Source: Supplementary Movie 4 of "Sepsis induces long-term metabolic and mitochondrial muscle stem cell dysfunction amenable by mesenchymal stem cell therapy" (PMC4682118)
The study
The authors induce sepsis in mice by caecal ligature and puncture (CLP) and examine muscle regeneration and the muscle stem cells (satellite cells), in the animal and in culture.

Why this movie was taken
It is one of four time-lapses combining cells from healthy or septic mice with healthy or septic mouse serum. Here both are septic: satellite cells sorted by FACS from the muscle of a CLP Tg:Pax7nGFP mouse (nuclear GFP used to sort them), grown on Matrigel in medium with serum from septic mice, taken 24 h after CLP. Cells were plated overnight before filming. Single panel, grey transmitted light (bright-field/phase, x10 objective); no fluorescence is shown. The printed clock runs from 0 to 3900 min (65 h). The methods give one image every 30 min; the file's 196 frames would fit 20 min, so the interval is unsure, and many frames look repeated. Scale bar 50 µm.

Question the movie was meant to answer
How do satellite cells from a septic mouse behave over days in septic serum, in movement, division and shape?

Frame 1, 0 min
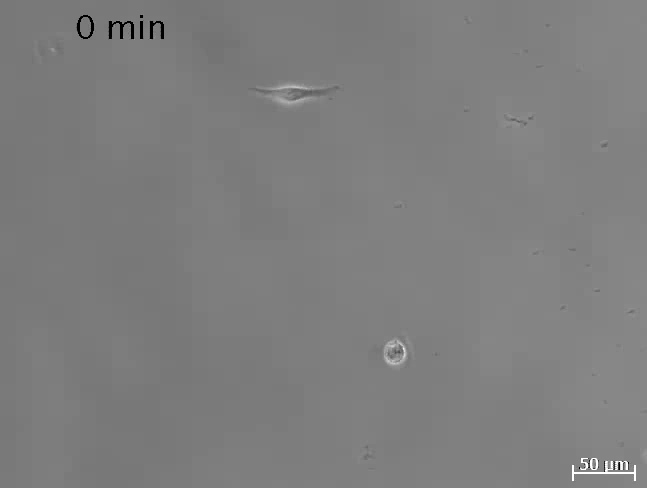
Satellite cells are the stem cells of skeletal muscle. In healthy muscle they lie quiescent between the fibre and its basal lamina; after injury they activate, crawl, divide as myoblasts, and then either fuse into new fibres or return to quiescence. Pax7 marks the lineage, and here its nuclear GFP reporter was used only for sorting. Matrigel stands in for the basal lamina, giving the cells laminin and collagen to grip through integrins. These cells come from a septic mouse and sit in septic serum, so the movie tests whether they can still run the activation programme when both their own history and their surroundings are septic.

After a night in culture, two cells are evident in a nearly empty field, so each is acting largely without contact from neighbours. One has attached and polarised: it is a spindle about 70 µm long, with a thicker body, probably around the nucleus, and a tapered process at each end, the usual form of an activated, potentially motile myoblast. The other is round, bright-edged and under 20 µm across, with a granular interior. It has not spread, and could be poorly attached, rounded for mitosis or dying; only its later behaviour can decide. Neither movement nor division can be judged yet.

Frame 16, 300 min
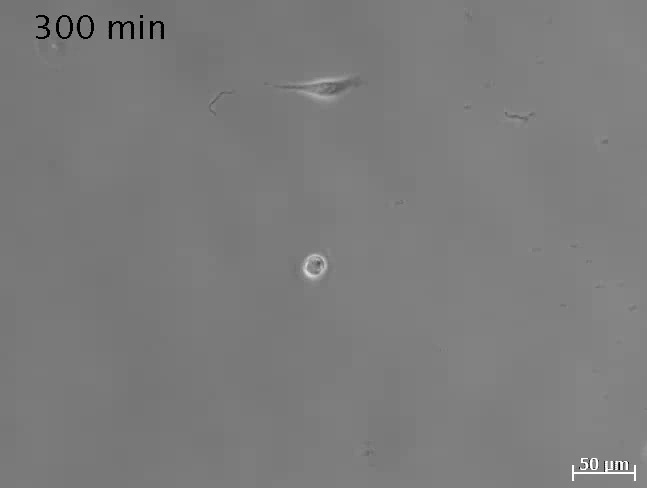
The two cells move in different ways, and neither divides. The spindle cell crawls slowly along its long axis: its body shifts roughly 25 µm towards one end, leaving a thin tail. A side protrusion appears by 160 min and is gone by 240 min, suggesting that the cell tests another direction but keeps its polarity. Probably, actin pushes the front forward while integrin adhesions grip the Matrigel and myosin draws in the rear.

The round cell travels much farther, about 90 µm, without spreading. It starts slowly, speeds up to about 40 µm/h between 100 and 200 min, then stops. Its outline is uneven while moving and smoother after it stops. This could be low-adhesion, amoeboid crawling, as satellite cells on isolated fibres can show through blebbing. Passive drift is not excluded, since a loose filament also shifts in the medium, although fixed debris rules out stage movement. Five hours without division makes mitosis an unlikely explanation for its initial roundness.

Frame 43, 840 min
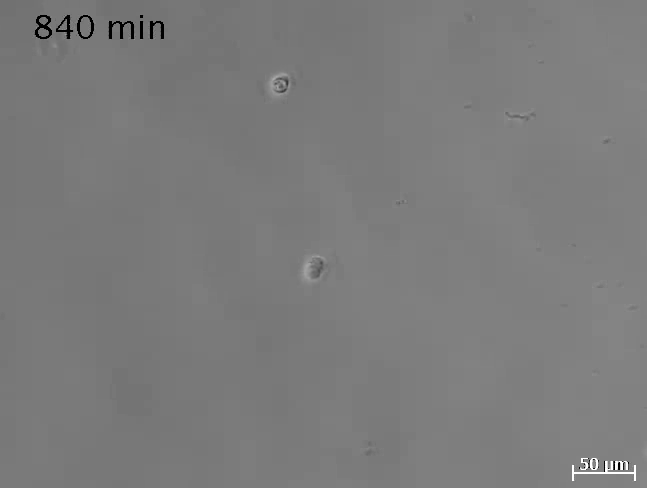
Both cells probably die over this interval, and neither divides. The spindle cell is still reaching forward at 360 min, when it is at its longest, roughly 85 µm, with a forked leading end. By the next new image, at 400 min, it has withdrawn that front and rounded its body, keeping only a tail; by 440 min it has recoiled toward the tail. It is a lobed, bleb-like mass at 480 min, bears one pale side bulge at 520 min, and from 560 min is a small, dense, motionless body. Such shrinkage and blebbing suggest apoptosis, in which caspase-cleaved ROCK1 drives actomyosin contraction (PMC8087448) as adhesions fail. Mitotic rounding fits poorly, because no daughters separate and it never respreads.

The round cell takes a different course. It stays put while the loose filament drifts past, so it is now held to the matrix. It swells slightly up to 560 min, then by 600 min abruptly loses its bright rim and becomes grainy and low in contrast. A ring-like inclusion, perhaps a vacuole or altered nucleus, shows briefly and fades by about 720 min. Sudden collapse after swelling suggests membrane rupture, as in necrosis or late apoptosis.

No death marker is shown, and two cells cannot separate septic damage from sorting, isolation or light stress.

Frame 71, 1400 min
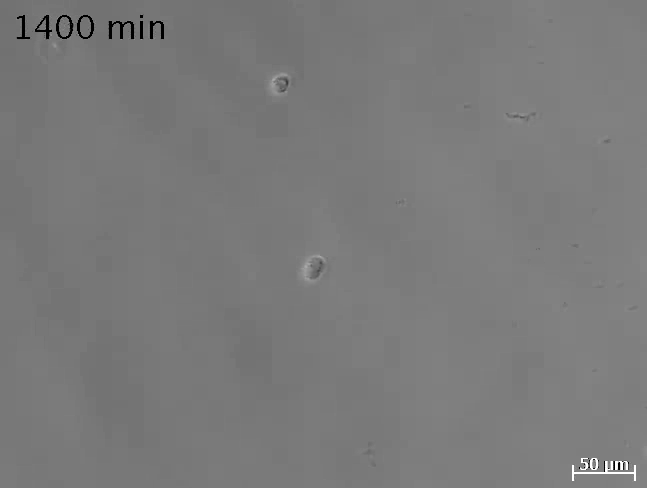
Neither cell recovers: for more than nine hours, both stay in place and neither respreads, extends a process or divides. This strengthens the reading that both are dead, since a living myoblast that had only rounded up would normally resume membrane activity or reattach within hours. Quiescence is a weaker alternative, because it would not readily explain the earlier collapse of one cell or the other's loss of its bright rim.

The smaller, denser body changes slightly: its bright interior gives way to a darker, uneven mass by about 1120 min and stays that way, probably as its contents condense or degrade. The larger cell remains grainy and keeps its size. Both remnants persist, probably because they stay stuck to the Matrigel and no phagocytes are evident to clear them, as macrophages would in muscle.

The lack of division alone says little about sepsis, since the first division of healthy satellite cells commonly takes a day or more after isolation.

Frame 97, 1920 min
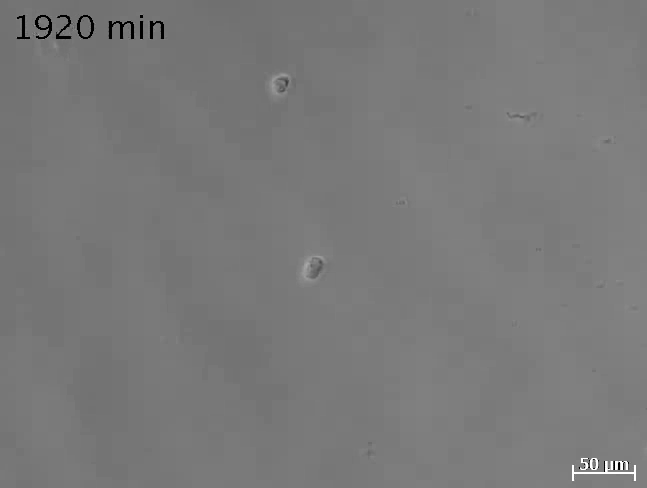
Neither cell visibly changes its behaviour over almost nine more hours: both stay in place, with no respreading, new process, blebbing or division, and small differences in their grain are no larger than the image noise. The former spindle cell has now been a compact body for more than 22 hours, and the larger cell has been grainy for about 22. Living myoblasts constantly remodel their cortical actin, so fixed outlines for this long fit inert remains best. The remains do not break up, perhaps because cross-linked or condensed proteins hold them together and nothing engulfs them.

Satellite cells can survive in a dormant state under other stresses, so stillness alone would not prove death; the earlier collapse and loss of the bright rim carry that argument. By now, with the night before filming added, most healthy satellite cells would be near or past their first division; on isolated fibres 84% divide between 24 and 48 hours (PMC3157006). In the companion movie, a septic cell given healthy serum rounds up, divides and respreads at about this time, so septic origin alone does not always block division. Here, however, the missing division probably reflects cell loss, and does not measure a slowed cell cycle.

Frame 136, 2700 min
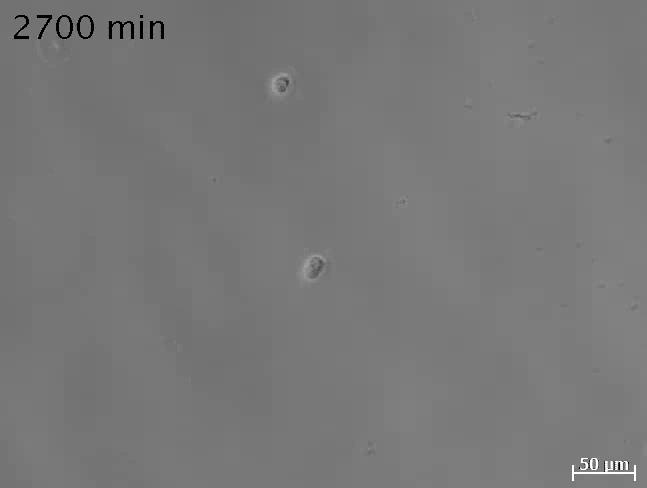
Neither cell resumes activity over another 13 hours: both stay in place at about the same size, with no protrusion, blebbing, respreading or division. Slight differences in grain and rim are too small to count as cell responses. The former spindle cell has now been compact for nearly 36 hours and the larger cell grainy for 35, so death remains the likeliest reading. The intact outlines call for some caution, since dead cells often fragment over such a time. An inert round body in the companion movie with healthy serum also kept its place and outline throughout, so such persistence is not peculiar to septic serum. A deeply inactive living cell is not strictly excluded without a viability dye.

By 45 hours of filming plus the night before, healthy satellite cells in growth medium would often have divided at least once. No migrating cell enters the field either, so nothing replaces these two or clears them. The field has probably lost its capacity to build a myoblast population, but the movie alone cannot assign that loss to sepsis.

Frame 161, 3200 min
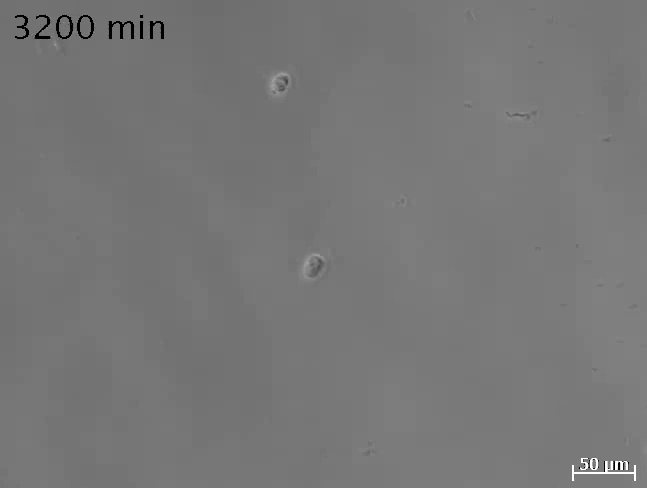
Neither cell shows any sign of activity over another eight hours. Both keep their place, size and main outline, with no protrusion, respreading or division, and the slight shifts in internal grain are no larger than the differences between neighbouring frames. From about 2960 min a tiny speck lies against the former spindle cell and changes place around its edge from image to image. It is more likely a loosely held particle or a shed fragment moved by the medium than a living process, because it shows no stalk and the body beneath does not respond. Both bodies probably remain stuck to the Matrigel. That hold needs no living cytoskeleton, because residual adhesions and matrix proteins can tether dead cells.

The former spindle cell has now been compact for about 44 hours and the larger cell grainy for about 43. Activation, crawling and division all need a sustained ATP supply, and sepsis is known from other work to impair satellite-cell metabolism and mitochondrial activity (PMC13658902). Energy failure is therefore one possible route to the early collapse, but this movie measures neither metabolism nor viability, and longer stillness adds little to separate it from culture stress.

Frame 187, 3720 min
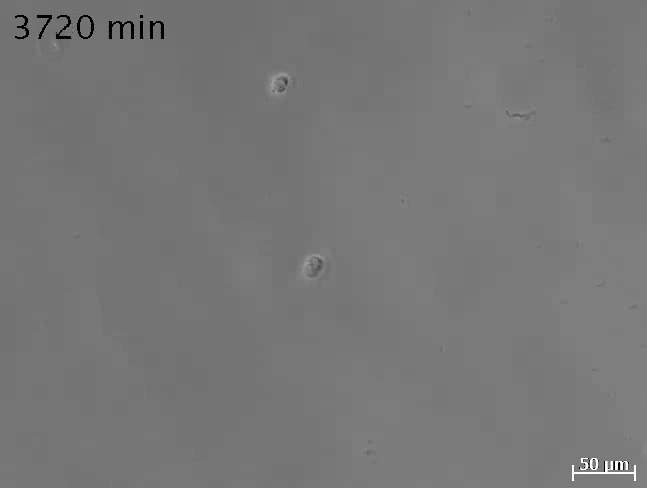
Neither cell resumes activity over nearly nine more hours: both keep their place and main outline, with no respreading or division, and the larger cell's slightly altered grain is within frame-to-frame variation. The tiny speck beside the former spindle cell keeps shifting around an unresponsive body, and briefly lies clear of it, so it does not mark a cell protrusion. The former spindle cell has now been compact for nearly 53 hours and the larger cell grainy for 52, so death remains the likeliest reading, still without a viability test.

The two bodies remain about 150 µm apart. Building muscle needs myoblasts to multiply, find one another and fuse, and with neither division nor movement, none of these steps can start here. Across 62 hours, all the crawling falls in roughly the first six, and the collapse that follows is over by about ten, so at least the spindle cell could begin crawling but did not sustain it. That could reflect damage carried from the septic muscle, factors in the serum, or stress from isolation and filming. Only the companion combinations of cells and serum, with more cells, could separate these causes.

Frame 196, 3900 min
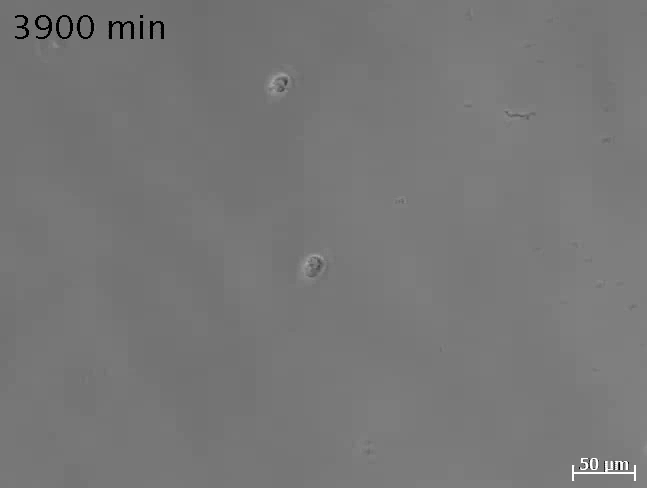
Neither cell recovers in the last three hours: both keep their place and main outline, with no protrusion, respreading or division, and small changes in grain are within frame-to-frame variation. The former spindle cell has now been compact for about 56 hours and the larger cell grainy for about 55, so early death remains the likeliest reading, though no viability test confirms it.

Over 65 hours, these septic cells in septic serum moved only early, lost their spindle or smooth rounded form within about ten hours, and never divided. At least one could polarise and crawl, so the failure probably lies in sustaining activation and survival rather than in an inability to attach or build a motile cytoskeleton. In the companion movies, septic cells in healthy serum were still spread, motile and more numerous by this time, whereas healthy cells in septic serum divided early but left only rounded, still bodies. That pattern makes a harmful effect of the serum plausible, but with one small field each it gives no population rate and cannot exclude culture stress.

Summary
Satellite cells rebuild muscle by activating, crawling, dividing as myoblasts and fusing. Crawling needs polarised actin, integrin grip on the matrix and a steady energy supply. Two cells from a septic mouse, in septic serum, began at most part of this programme and did not sustain it. At 0 min one was a polarised spindle about 70 µm long; the other was round and unspread. By 300 min the spindle had crawled roughly 25 µm, and the round cell had travelled about 90 µm, fastest between 100 and 200 min. The spindle was at its longest, still reaching forward, at 360 min. It withdrew its leading process by 400 min, collapsed by 440 min, was lobed and bleb-like at 480 min, and was compact from 560 min, which suggests apoptosis. The round cell swelled slightly, then lost its bright rim and turned grainy by 600 min, perhaps through membrane rupture. From about 840 to 3900 min neither cell migrated, respread or divided. Both are probably dead, though dormancy is not strictly excluded.

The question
The movie answers this partly. These septic cells moved only in roughly the first six hours, collapsed or lost their smooth round form by about ten, and never divided in 65 h. The frames at 0 and 300 min show the initial shapes and movement; those from 360 to 840 min show the collapse and loss of rim; those from 1400 to 3900 min show the lasting stillness. The absence of division is clear for this field, but it probably reflects early death and does not measure a slowed cycle. The companion movies help. Septic cells in healthy serum stayed spread, with a division at about 1880 min and several motile cells at the end. Healthy cells in septic serum divided by 180 min and again later, but only rounded, still bodies remained by about 3500 min. Septic origin alone therefore does not always prevent division, and the serum may shorten survival, perhaps sooner in septic cells. Healthy cells in healthy serum multiplied freely. Each is one field, so neither a population rate nor the cause can be fixed.

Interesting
The round cell travelled about 90 µm along a nearly straight path without spreading, then stayed anchored. This could be amoeboid, low-adhesion migration, or drift followed by sticking. I am unsure which. Imaging cortical actin and myosin every minute, with ROCK or myosin inhibitors and beads to report flow, would separate them.

The two cells failed in different ways within hours of each other: one shrank with apparent blebbing, the other swelled slightly and then abruptly turned grainy. Apoptosis and necrosis may both occur, or one process may have been seen at different stages. New images come only about every 40 min on the printed clock, so each collapse is poorly resolved. My confidence is moderate to low. Annexin V, a caspase-3/7 reporter and propidium iodide, with caspase or necroptosis inhibitors, would test this.

Both bodies kept their main outlines for more than 50 h without breaking up. Inert remains stuck to Matrigel, with no phagocytes to clear them, are likely; deep dormancy is less so. Similar still, round bodies persist in companion movies with either serum, so their persistence is not a mark of septic serum. A viability dye and mitochondrial potential probe at the end, followed by a switch to healthy serum, would show whether either can recover.

